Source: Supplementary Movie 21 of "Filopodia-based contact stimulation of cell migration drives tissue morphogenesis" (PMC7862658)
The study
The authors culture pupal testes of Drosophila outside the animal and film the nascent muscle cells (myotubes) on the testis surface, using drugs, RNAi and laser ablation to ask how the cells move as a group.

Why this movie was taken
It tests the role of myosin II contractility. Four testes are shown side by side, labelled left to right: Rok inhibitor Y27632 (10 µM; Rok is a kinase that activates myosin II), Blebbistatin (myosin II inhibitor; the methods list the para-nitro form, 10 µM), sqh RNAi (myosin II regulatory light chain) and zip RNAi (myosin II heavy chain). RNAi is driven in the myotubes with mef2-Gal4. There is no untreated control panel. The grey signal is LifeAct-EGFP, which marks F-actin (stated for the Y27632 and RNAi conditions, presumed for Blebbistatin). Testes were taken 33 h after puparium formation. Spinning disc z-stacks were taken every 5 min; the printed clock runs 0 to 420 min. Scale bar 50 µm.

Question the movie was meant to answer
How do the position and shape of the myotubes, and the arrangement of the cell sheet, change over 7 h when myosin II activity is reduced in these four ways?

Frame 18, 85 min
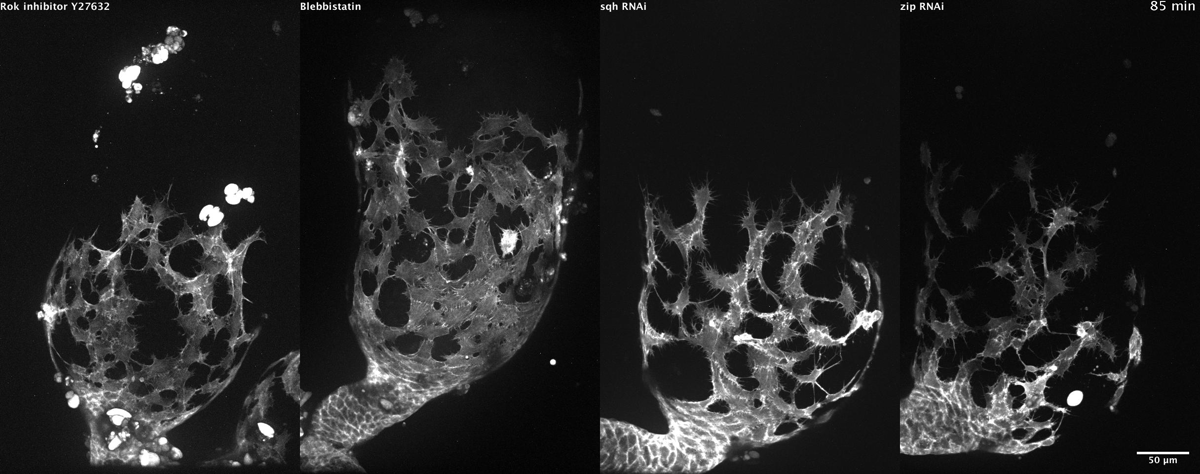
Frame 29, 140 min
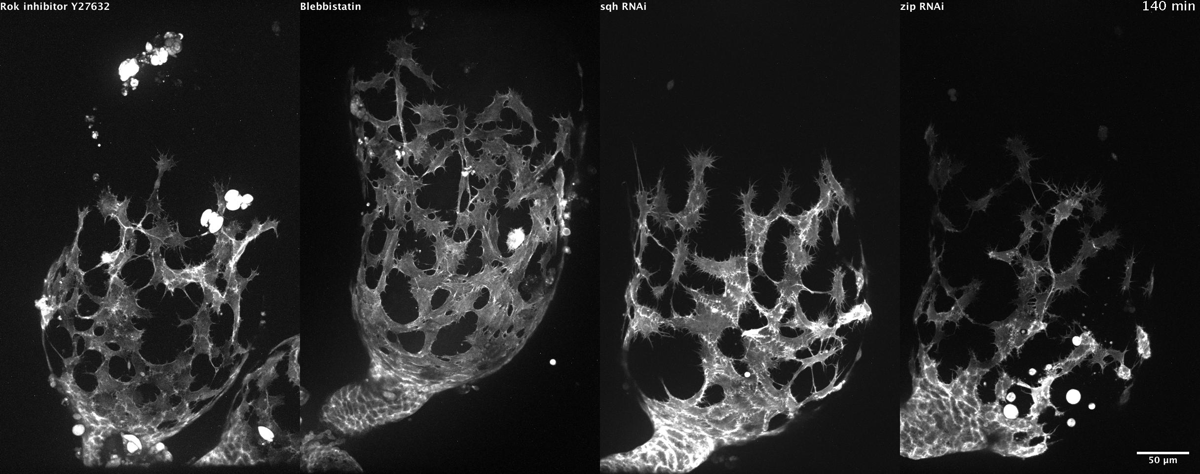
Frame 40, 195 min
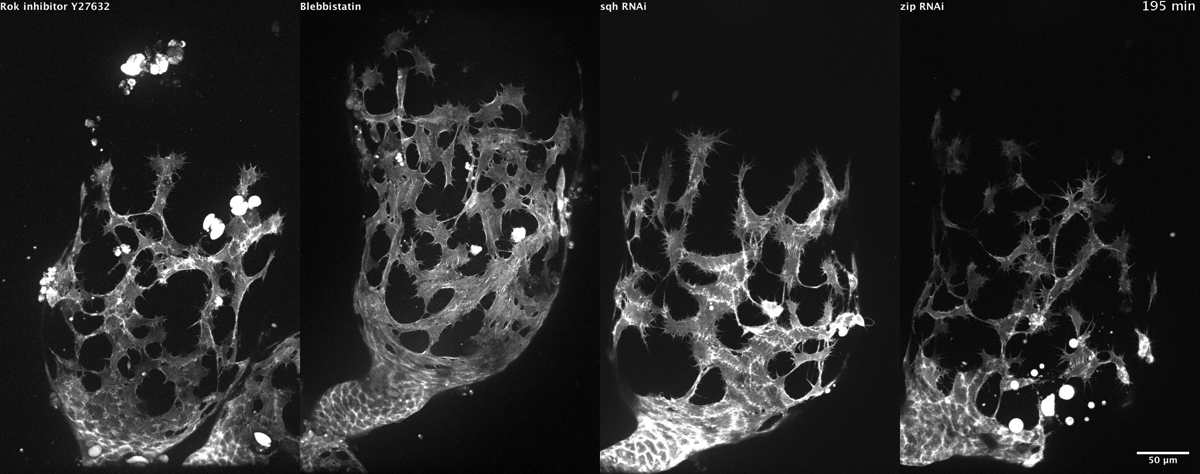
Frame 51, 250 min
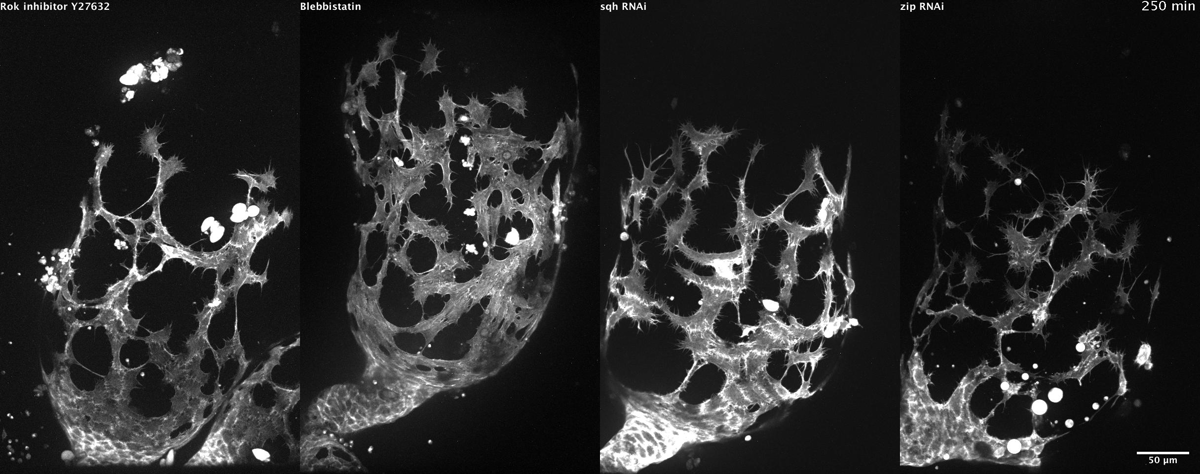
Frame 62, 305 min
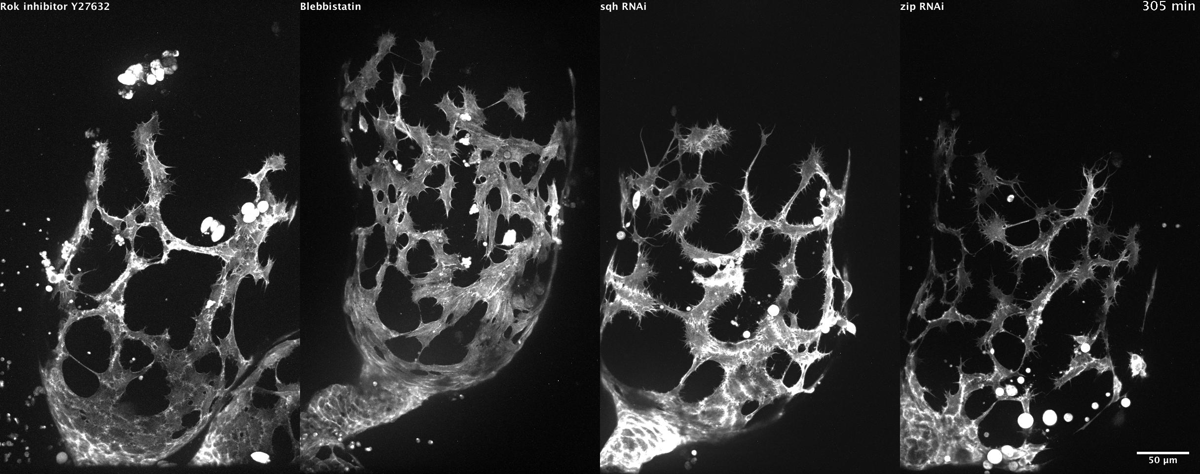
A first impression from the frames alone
The rim of a shrinking gap seems to become the arch, whose void-facing edge later changes from spiky to a smooth cable. Seen: a large oval gap rounds up by about 45-60 min with a smooth, actin-rich rim. Its proximal rim cells lie where the arch forms by about 105-140 min. The arch carries spikes pointing into the void until about 195 min, then narrows by about 250-305 min to a smooth cable that lasts for over an hour. Known: smooth concave actin edges often mark tension, and spiky edges mark protrusion. Inference: the same edge switches from protrusive to cable-like although Rok is inhibited, either through Rok-independent or residual contractility or because stretching suppresses protrusion. The notes treat gap rounding and the cable as separate events.

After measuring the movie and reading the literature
A muscle-cell bridge temporarily loses its spikes
In one fly testis treated with a Rok inhibitor, cells bordering a small round gap seem to become a bridge over a larger hole, and the bridge's edge facing that hole loses its spikes for about two hours, mostly before the bridge thins, and then becomes spiky again for reasons not tested.

What cannot be decided comes first. This is one arch in one Rok-inhibited testis. Tension, myosin and cell outlines were not imaged and nothing was cut, so the cause of the edge change is untested.

Nascent muscle cells crawl over the fly testis as a loose sheet with gaps behind the front. The first reader proposed that a shrinking round gap's rim becomes an arch over a central hole, and that the arch's hole-facing edge switches from spiky to a smooth cable as it narrows.

The change of edge is there. The gap rounds at 45 min (circularity 0.88). Five of five rim points followed by optical flow end in the late strand, although several points traced backwards fall in the old gap, so later tissue probably joins. Spike area on the hole-facing edge falls about eightfold, and spike number nearly fivefold, then spike area returns to its starting level by about 375-400 min; this holds across thresholds and filter sizes.

Four corrections follow. The gap does not steadily shrink: after a partition its area fluctuates until processes fill it. The rounded gap bordered one face of the rim cells, whereas the switching edge is the opposite face. The side edges lose and regain spikes too. And the order is different from that described: most spikes are gone by about 195-210 min, when the bridge is thickest (22.5 px) and the hole has not grown; thinning to about 9 px comes afterwards.

That order weakens the simple explanation that stretching removed the spikes. Tracked tissue on the bridge does lengthen, by about 14% before 200 min and 36% by 295 min, and spikes return once lengthening stops. But across all holes in the four panels growth and smoothness are unrelated. Stretch remains my best guess at less than even odds; residual contractility and a wider fall in protrusion stay open.

Smooth concave edges are not peculiar to Rok inhibition: they appear by eye in all three other movies opened. The spiky-to-smooth change itself is only suggested by eye in Movie 3, and counting does not confirm it.

The source paper prints stills of this testis (Fig. 7c), finds almost no adhesions on stretched actin-cable edges (Fig. 3k) and describes tissue 'under stretch'. Elsewhere actin arcs persist without NM IIA-induced contractility (PMC8391736). What is left is one edge's history, a lead worth a laser cut in more testes and not a finding.

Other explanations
1. Residual or Rok-independent contractility (about 25%). For: loss of spikes while the bridge thickens and before the void grows could fit an edge drawing tight; 10 µM may be incomplete. Against: the void does not close, it enlarges. Not excluded.
2. Wider fall in protrusion around the void, or drug/culture effect (about 20%). For: side edges lose and regain spikes in the same period. Against: front cells look spiky throughout, by eye.
3. Cells added into the gap change the bridge's make-up (about 10% as main cause; likely as a contribution). For: the gap is filled at frames 32-34, just before spikes fall, and back-traced points land in the old gap. Against: all five forward-tracked rim points stay in the strand.
4. Projection, threshold or brightness artefact (under 5%). Against: stable over thresholds and radii, brightness changes the wrong way.

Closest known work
Nearest: PMC7862658 (source, opened): same testis in Fig. 7c, adhesion-poor stretched actin-cable edges, cables around gaps. Left as new: only the time course of one edge under Rok inhibitor.
PMC8391736 (passages opened): single U2OS cells on structured substrates keep invaginated actin arcs without NM IIA-induced contractility; differs in cell type, and other myosin II isoforms remain in that knockout.
PMC10482382 (passages opened): MDCK colony edges form actin cables where concave and focal adhesions where convex; no Rok-inhibited bridge.
PMC4309897 (passages opened): cables over non-adherent gaps; blebbistatin or laser cut relaxes a partly closed gap; contractility is needed for closure.
PMC5769643 (passages opened): sqh and zip knock-down leave holey adult muscle sheets; no live edge states.
PMC12527913 (abstract opening only): crawling at convex and purse-string movement at concave edges.

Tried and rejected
Growing holes have smooth rims: no general relation in 4 of 4 panels. Thin bridges are smooth: fails in time order. Movie 3 as a counted example of the switch: not supported (notch counts 7-13 with no clear fall; overall front density 3.3, 3.5, 3.5 per 100 px over time). Concave stretches in Movie 3 carry fewer filopodia (rho -0.39, 2.5 against 5.2 per 100 px in extreme quartiles), but segments are not independent and filopodial bases bias the curvature. Larger holes have more spike area (rho 0.44-0.57), a size effect of the index. Steady shrinkage of the gap: rejected. Brightness or threshold artefact: rejected. DMSO control: none found; Movie 5 is CK666.

